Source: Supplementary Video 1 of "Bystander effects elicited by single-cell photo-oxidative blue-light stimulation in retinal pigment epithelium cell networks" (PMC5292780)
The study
The authors grow ARPE-19 cells (a human retinal pigment epithelium line) as mature monolayers, stimulate one cell with a focused blue laser to cause photo-oxidative stress, and image live dyes for calcium, reactive oxygen species, mitochondrial potential and cell death, with or without gap junction blockers.

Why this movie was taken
It most likely shows the stimulated condition without a blocker, with cells loaded with Fluo8 AM (green, brighter when calcium rises). The text also cites this video number once for the ROS dye H2DCFDA, so the dye is not fully certain. Single panel, spinning disk confocal, probably a 60x lens. The asterisk marks the cell stimulated at 488 nm (0.32 µm spot over its mitochondrial network, 20 ms pulses at 1 Hz, 10% laser intensity). It is absent in the first frame and present in the last. No clock or scale bar is visible in the two frames seen; the frame interval is not stated.

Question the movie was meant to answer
Does the green signal change in the stimulated cell or in other cells, and if so when, where and in which cells?

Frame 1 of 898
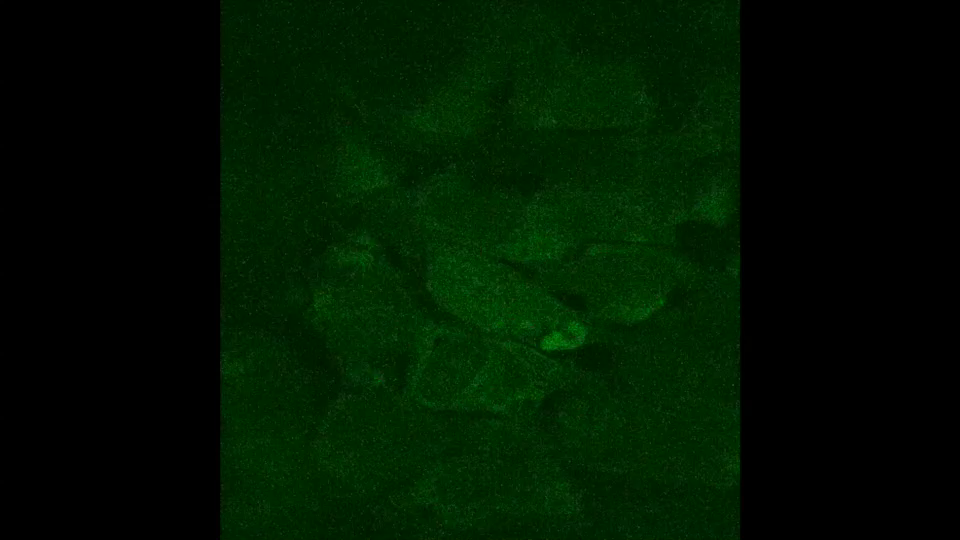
The ARPE-19 monolayer is at rest, with calcium probably held low in nearly every cell: the dye, most likely Fluo8, gives only a faint glow that barely separates the cells from the darker gaps between them. Resting cells keep cytosolic calcium near 100 nM by pumping it out across the plasma membrane and into the ER, while mitochondria buffer local rises. In other work, RPE cells are coupled by gap junctions made of connexins 43 and 46 (PMC2905638), which can pass ions and small messengers such as IP3, so a disturbance in one cell can reach its neighbours; released ATP acting on P2Y2 receptors offers a second route, and a model of ARPE-19 calcium waves needs both (PMC4466493).

The experiment will test this coupling by directing blue light at one cell's mitochondria, where flavins and other absorbers can generate reactive oxygen species. No cell is marked as stimulated yet, so this frame serves as the baseline.

The broad, flattened cells in the centre differ slightly in brightness, which may reflect dye loading, thickness or focal height as much as calcium. One small, compact body at the tip of the central elongated cell is clearly brighter before any marked stimulus. It could be a rounded or stressed cell, a fragment, or a dye-rich cell process. If the dye is H2DCFDA instead, the dimness would indicate low accumulated oxidation.

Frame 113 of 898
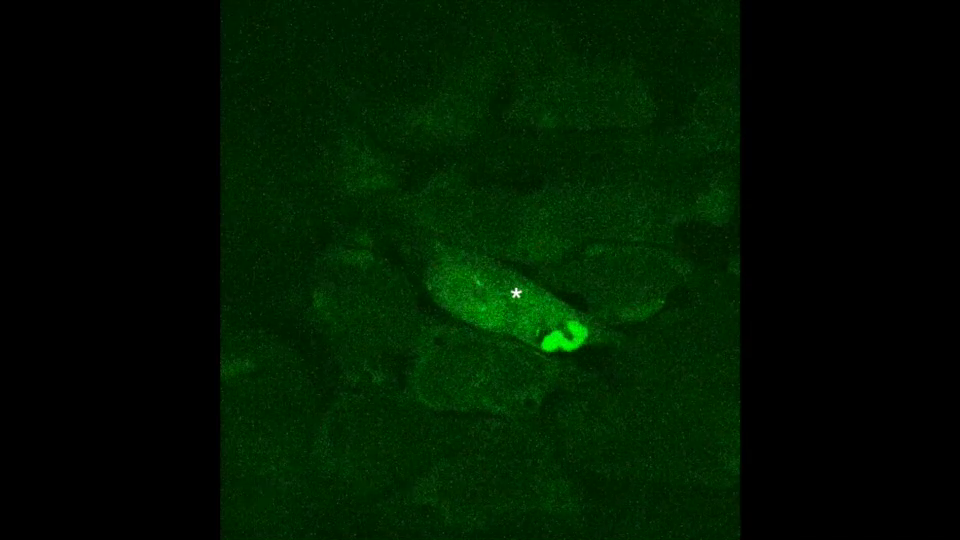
The stimulated cell has switched from rest to a strong response that it has not visibly shared with its neighbours. Its dye signal stays near baseline, sagging slightly as if bleaching, for about 100 frames after the asterisk appears; it then climbs steeply through its whole body, the bulk of the rise so far falling within about ten frames, while adjoining cells stay dim. If the dye is Fluo8, calcium has flooded the cytosol.

A delay followed by a cell-wide rise fits a threshold: mitochondrial ROS could build up until they sensitise IP3 receptors or impair calcium pumps, after which calcium-induced release spreads from the ER. Calcium entry through the plasma membrane is also possible. With H2DCFDA I would expect slower accumulation, although a ROS burst could look similar. The onset is real rather than an editing jump, since the cells change smoothly through the marker's brief fade; but the asterisk may not mark the first light pulse, so the biological delay is uncertain.

The compact body at the cell's tip brightens too, starting with the cell and reaching near-saturation, so it probably belongs to this cell or connects closely with it, rather than being an inert fragment. Any gap junction coupling has not yet produced a detectable rise next door.

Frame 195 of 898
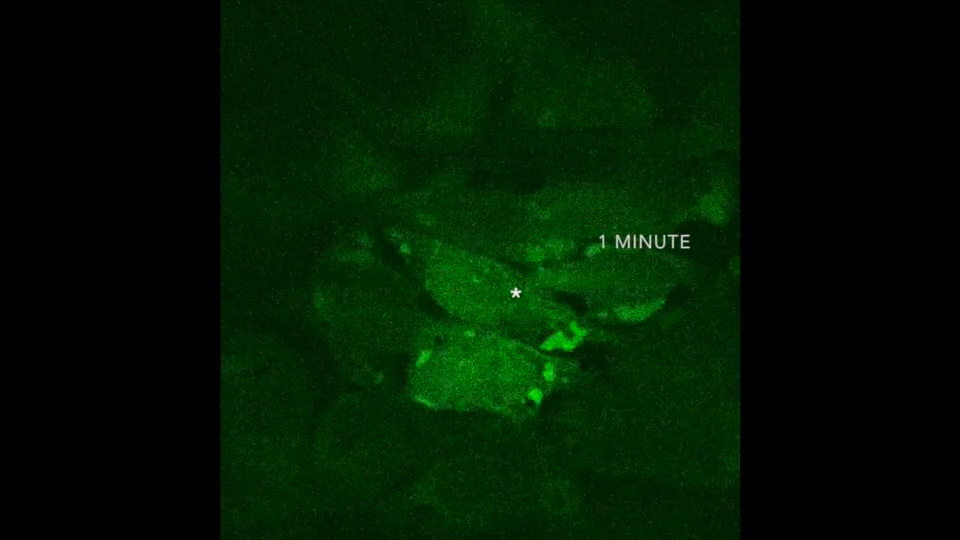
The stimulated cell is recovering from its calcium peak as the response appears in adjoining cells. Its signal first climbs further and becomes strongest in a sharply bounded oval, most likely the nucleus, then fades through the cell. Calcium can enter the nucleus through nuclear pores and clear more slowly there, although Fluo dyes also often glow more brightly in nuclei. This reversal favours Fluo8: oxidised H2DCFDA should not readily return to its dim form, though bleaching or leakage could lower its signal.

The neighbour below then brightens throughout, becoming about as bright as the stimulated cell, with intense patches around its margin; the one toward the compact body's end rises more weakly, mainly along its edge. Distant cells stay near baseline. This order fits IP3 or calcium crossing gap junctions and triggering fresh release, but ATP released locally could also do it. Marginal patches may mark calcium entry or thin processes.

The lower neighbour lifts slowly first, from about frame 180, and steepens only toward frame 195, some 80 frames after the source's own rise. Such a slow foot fits a messenger building to a threshold before regenerative release takes over.

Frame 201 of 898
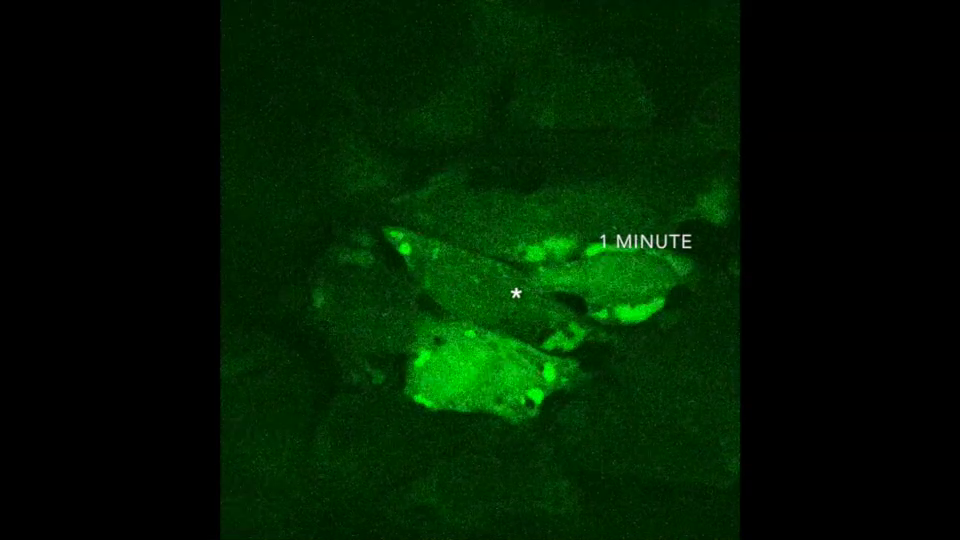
The neighbours are now mounting their own calcium responses while the stimulated cell continues to recover. The cell below brightens steeply throughout, most strongly across a broad central region that is probably its nucleus and the thick cytoplasm around it. The cell beyond the compact body, previously raised mainly along its edge, follows with a rise through its whole body.

Because both climb as the source cell falls, calcium simply leaking across from it is an unlikely explanation. A messenger such as IP3, arriving through gap junctions or produced after ATP release, more plausibly triggers each neighbour's own ER stores. Their staggered rises could reflect different coupling or thresholds.

The compact body dims with the stimulated cell, strengthening the case that they are connected. Small spots at that cell's opposite tip brighten instead, so they may be a neighbour's process or a local late release. Patches bordering the cell above also brighten, but its body and distant cells barely change, so the spread remains local.

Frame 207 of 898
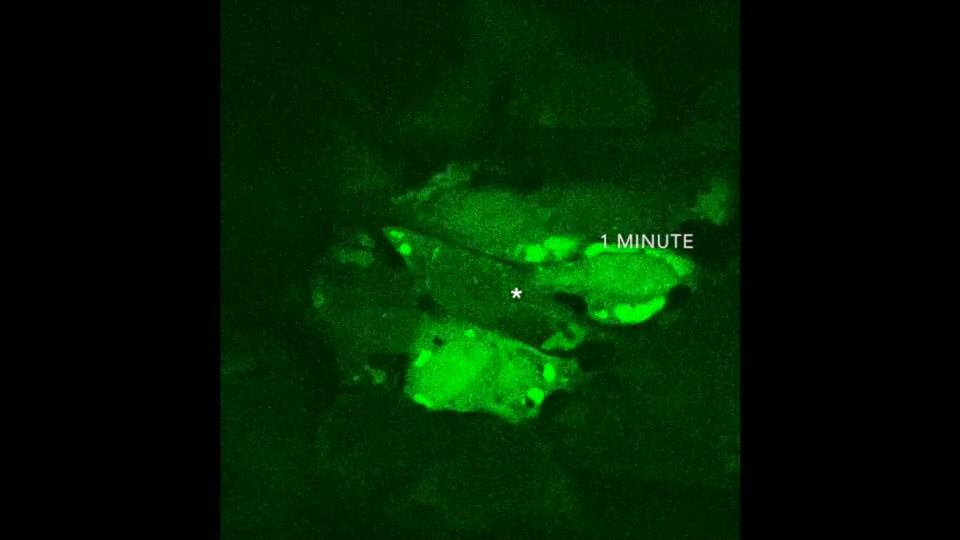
The calcium response is recruiting more of the ring of cells touching the stimulated cell, each on its own schedule. The cell below led and is now near its peak, with its probable nucleus standing out more clearly from the cytoplasm. The cell beyond the compact body rises steeply throughout, including a sharply outlined oval that is probably its nucleus. The cell above, whose body had barely changed, now begins a weaker, broad rise, strongest in the half toward the stimulated cell's pointed tip.

The stimulated cell meanwhile keeps dimming, so these later rises probably reflect a messenger delivered earlier and then amplified by each neighbour's own IP3 receptors. Unequal delays among cells that all border the source could reflect differences in junction number, purinergic receptors or store filling; the sequence alone cannot separate gap junctions from ATP. Marginal patches on the far left neighbour brighten slightly, but its body and more distant cells stay near baseline, so recruitment remains largely confined to direct neighbours.

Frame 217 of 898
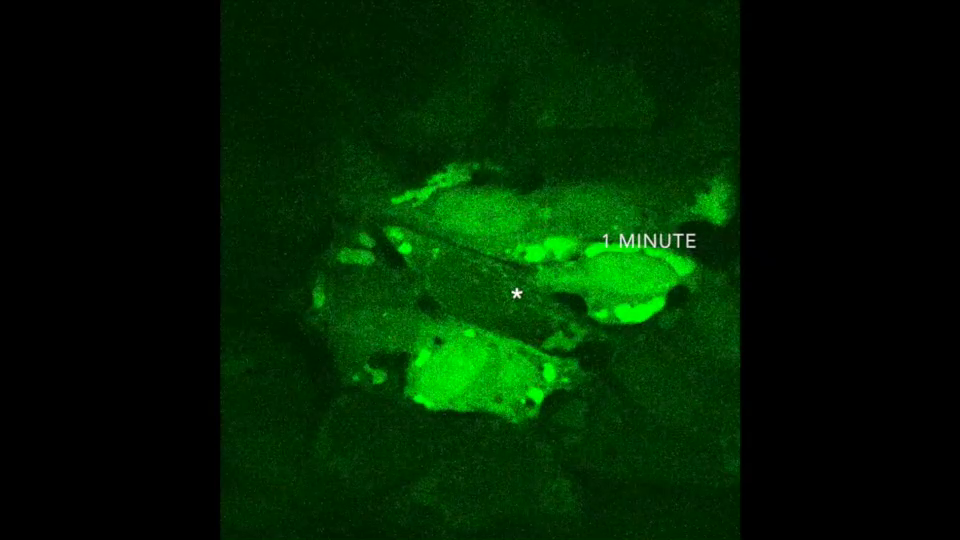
The calcium response is still advancing through the ring of direct neighbours while its first members level off. The cell above now rises clearly through its body, with an oval, probably its nucleus, standing out, and the ragged fringe at its far edge brightens sharply. If that fringe belongs to this cell, the signal has crossed from the side facing the source to the opposite margin, as expected if IP3 receptors regenerate release along the way. The fringe could instead be thin processes of the next cell.

The left neighbour, earlier limited to marginal patches, now begins a weak rise through its body, strongest in the part next to the cell below. That cell may therefore be relaying the signal, although a slow response to the source or to ATP fits too.

The cell below and the one beyond the compact body hold near plateau, while the stimulated cell and compact body dim slightly further. Cells beyond the ring show at most a faint lift toward the lower right.

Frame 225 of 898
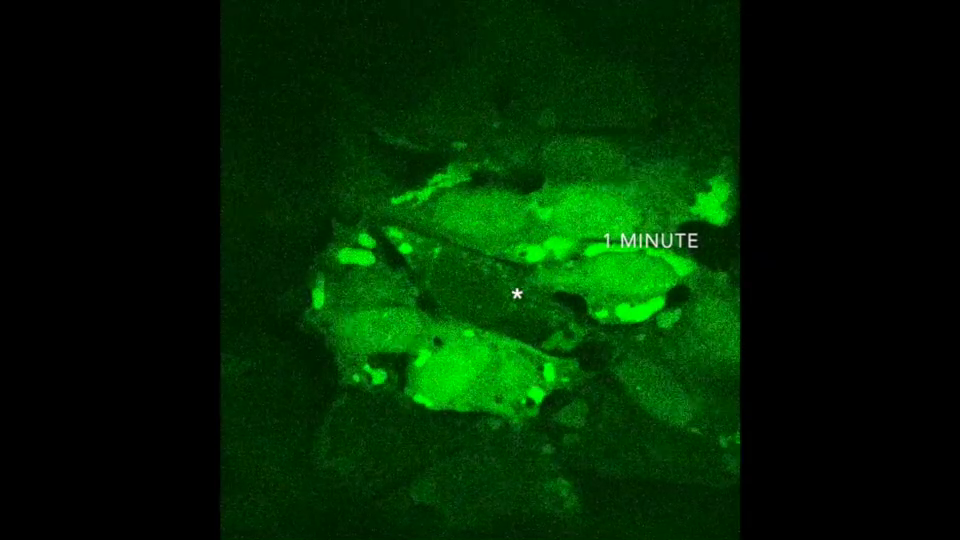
The calcium response is crossing from the direct neighbours into the next tier of cells. The cell at the far right, beyond the one next to the compact body, and an elongated body just below it brighten weakly, as does a faint oval past the cell above. Meanwhile the left neighbour climbs clearly, chiefly in a broad oval beside the cell below, which is probably its nucleus.

What I called one cell above may be two: a second nucleus-sized oval now rises next to the first, already bright one, so a later-recruited neighbour fits, although a binucleate cell crossed by a slow internal wave remains possible.

The leading neighbours hold their plateau and the source stays dim, suggesting relay by regenerated release rather than continued supply from the source. The far-right cell starts while the left neighbour is still rising, so contact with the source alone does not set timing; uneven coupling or diffusing ATP could. Cells toward the bottom barely respond.

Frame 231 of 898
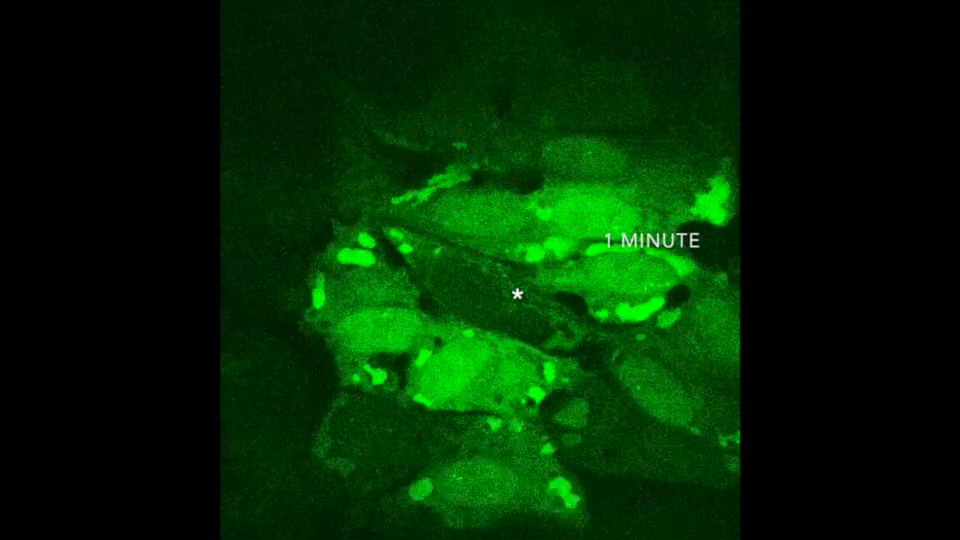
The calcium response now reaches a second-tier cell at the bottom, separated from the source by the cell below. That bottom cell rises abruptly: its cytoplasm and marginal patches brighten first, including the region facing the cell below, and an oval that is probably its nucleus then stands out. The cell below had already been near its plateau for some time, so the lag fits a messenger such as IP3 slowly accumulating to threshold before regenerative release takes over.

The large cell beside it also borders the cell below yet stays dim except for a faint lift at its far margin. Such selectivity is easier to explain by uneven gap junction coupling than by evenly spreading ATP, though differing receptors or store filling could do the same.

The elongated cell at lower right and the oval past the cell above climb further. Meanwhile the cell beyond the compact body and the left oval above begin to dim, probably as pumps such as SERCA overtake release, so recovery seems to be following the wave outward.

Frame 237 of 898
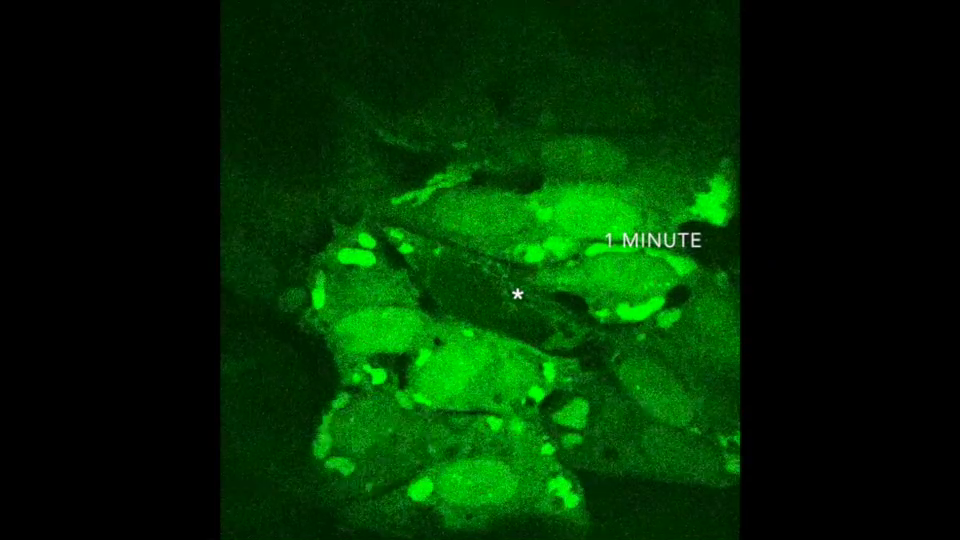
The calcium response now recruits the large lower-left cell, so its earlier dimness was a delay. That removes the case I made from selectivity for uneven gap junction coupling over ATP.

Its far-margin patches stand out most because they start brightest, but relative to their own final level they rise together with the cell body, nucleus and the side facing the cell below, all within a few frames. No slow front crosses the cell. Release sites throughout it therefore seem to fire almost together, as expected if IP3 had already risen cell-wide by diffusion or through surface receptors before release began; the sequence does not show which side the signal entered. Because the bottom cell rose a few frames earlier, it could be a relay.

The bottom cell climbs further, its probable nucleus now sharply distinct, and a small body beside the left neighbour's outer edge newly lights up, perhaps a process of another cell. The far-right cell begins to dim, while the elongated one below it levels off at its peak. The source stays dim, consistent with propagation that no longer needs its elevated calcium.

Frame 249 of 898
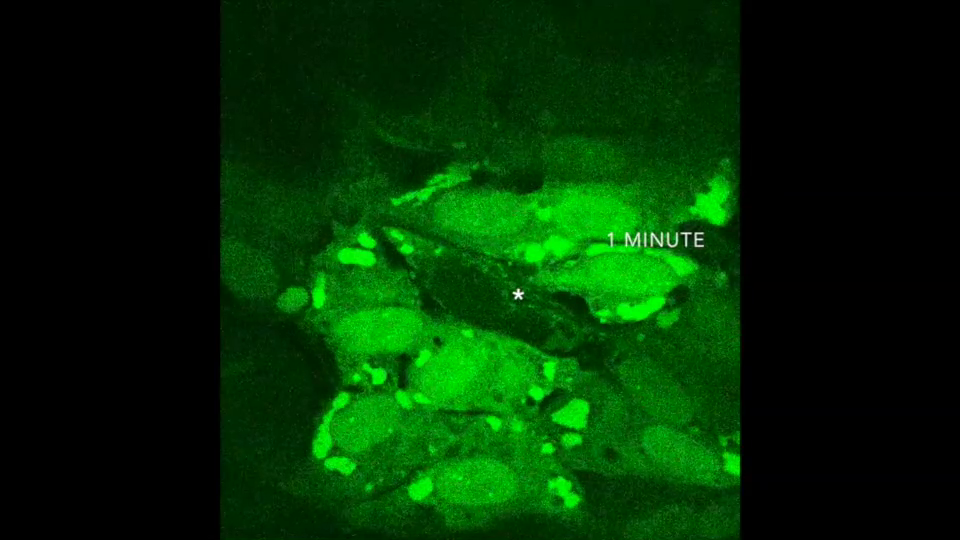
The calcium response is spreading to another set of outer cells while the earlier second-tier cells recover. At lower right, an oval that is probably a nucleus emerges and keeps brightening as the elongated one next to it fades. Their matching shapes suggest that the elongated "cell" I described is also a nucleus, of a separate, earlier-responding cell. Adjacent cells in opposite phases fit each firing and clearing its own stores, probably by IP3-triggered release followed by SERCA uptake.

The lower-left cell's rise now fills its probable nucleus too. Beyond the left neighbour, a broad cell lifts faintly after the small body at its edge had begun to brighten, so that body may be its thin process. A very faint lift also appears in the bottom-right corner. These outer responses are weak, perhaps because the messenger is diluting.

The cell beyond the compact body, which had begun dimming, brightens again, suggesting a second release or renewed input. The source stays dim, so its own calcium is unlikely to drive this.

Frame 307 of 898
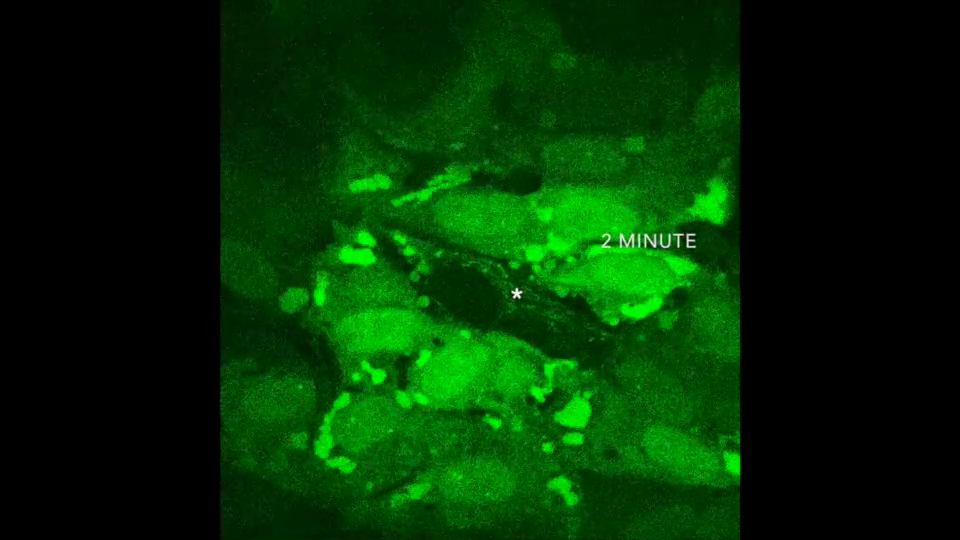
Outer cells are now cycling calcium rather than responding once, and the response reaches further. The bottom cell's nucleus, the elongated nucleus at lower right, the oval past the cell above and the lower-left cell all dip and then rise a second time between about frames 275 and 295; several direct neighbours ripple on their plateaus too. Repeated release and SERCA refilling under persistent IP3 would explain this, and oxidised H2DCFDA would not, so Fluo8 gains support.

New responders include a cell beyond the left neighbour and the source's far end, whose margin facing the source becomes intense; a broad cell near the top, which soon fades; and cells at the far lower left and upper right edge. They need not follow strict tiers, so relay or diffusing ATP remains possible. If the captions mark minutes, each spans about 90 frames, putting one cycle near half a minute.

The stimulated cell looks different from one that has recovered. Its nucleus is now a dark oval, dimmer than it was at rest, a fine network stands out in its cytoplasm, and small round bodies gather along its borders. What I called recovery may partly be dye loss through a damaged membrane, or bleaching, with dye kept in mitochondria or ER. The round bodies could be blebs from this cell or its neighbours; death is not shown.

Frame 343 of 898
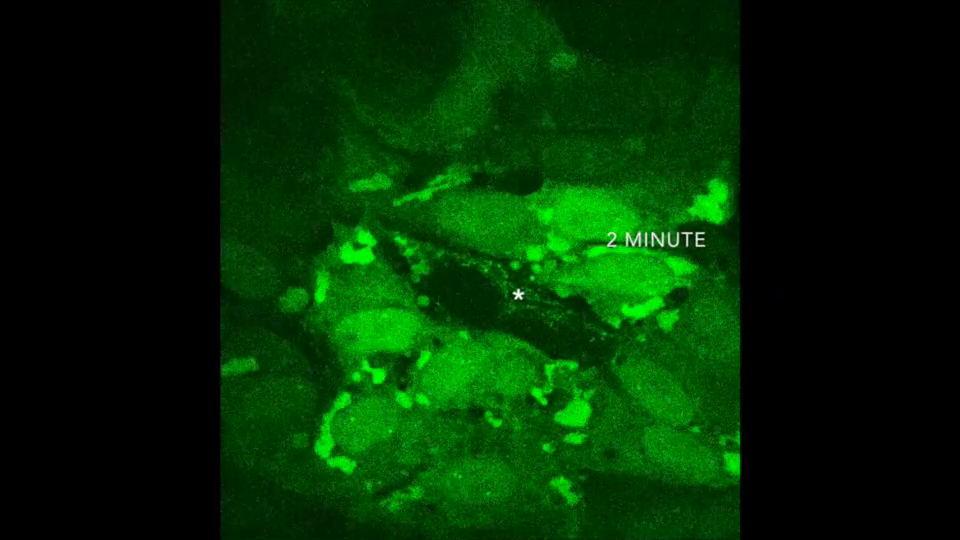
Outer cells keep cycling calcium, each on its own schedule. The bottom cell has a third transient: its nucleus brightens, then fades again. The oval past the cell above does the same slightly sooner. The elongated nucleus at lower right rises once more as the nucleus next to it dims, repeating their earlier alternation. Thin margins by the stimulated cell's tip brighten with it, probably processes of the same cell. Repeated release, SERCA refilling and recovery of IP3 receptors from inactivation could set these separate rhythms: the bottom cell and the oval repeat about every 40 frames, the elongated nucleus about every 50. Coupling that recruits cells need not synchronise them.

At the far left, a small bar lights up while a nearby nucleus fades, and the lower-left cell partly revives. Most direct neighbours stay raised, with only modest changes, suggesting continued entry or weaker clearance.

The stimulated cell joins none of this. Its nucleus stays dark and its cytoplasmic network persists, which fits lost dye or bleaching better than healthy recovery, though membrane rupture is unproven. Oscillations around it therefore no longer appear to need its calcium.

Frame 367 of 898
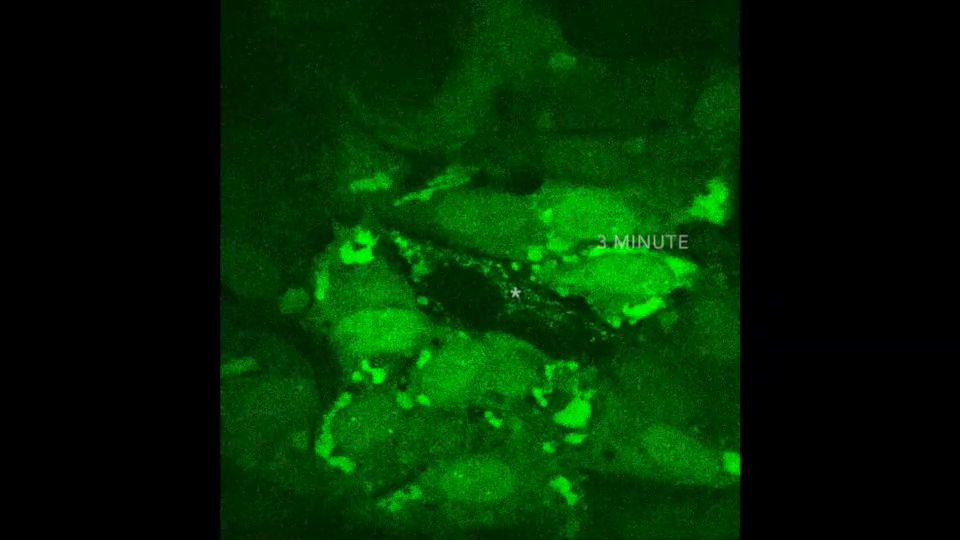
The outer cells continue to cycle calcium independently while the stimulated cell stays out of it. The oval past the cell above rises and falls in one brief transient, and the bottom cell's nucleus brightens again after its third fade, more weakly than before, while the lower-left cell and the bar at the far left fade. The elongated nucleus at lower right loses its signal together with the thin margins near the stimulated cell's tip, supporting their assignment to one cell. Its partner dims too rather than rising, so the alternation I described looks like a coincidence of separate clocks, not a coupled exchange. The broad top cell completes a second rise and starts to fall, and the cell at the upper right edge begins its own second lift, so even these distant, late responders repeat.

Most direct neighbours remain elevated, with a slight decline in some, consistent with sustained entry or slow clearance. The stimulated cell's dark nucleus and grainy network persist, with the network perhaps slightly clearer: probably dye held in mitochondria or ER after cytosolic dye was lost or bleached.

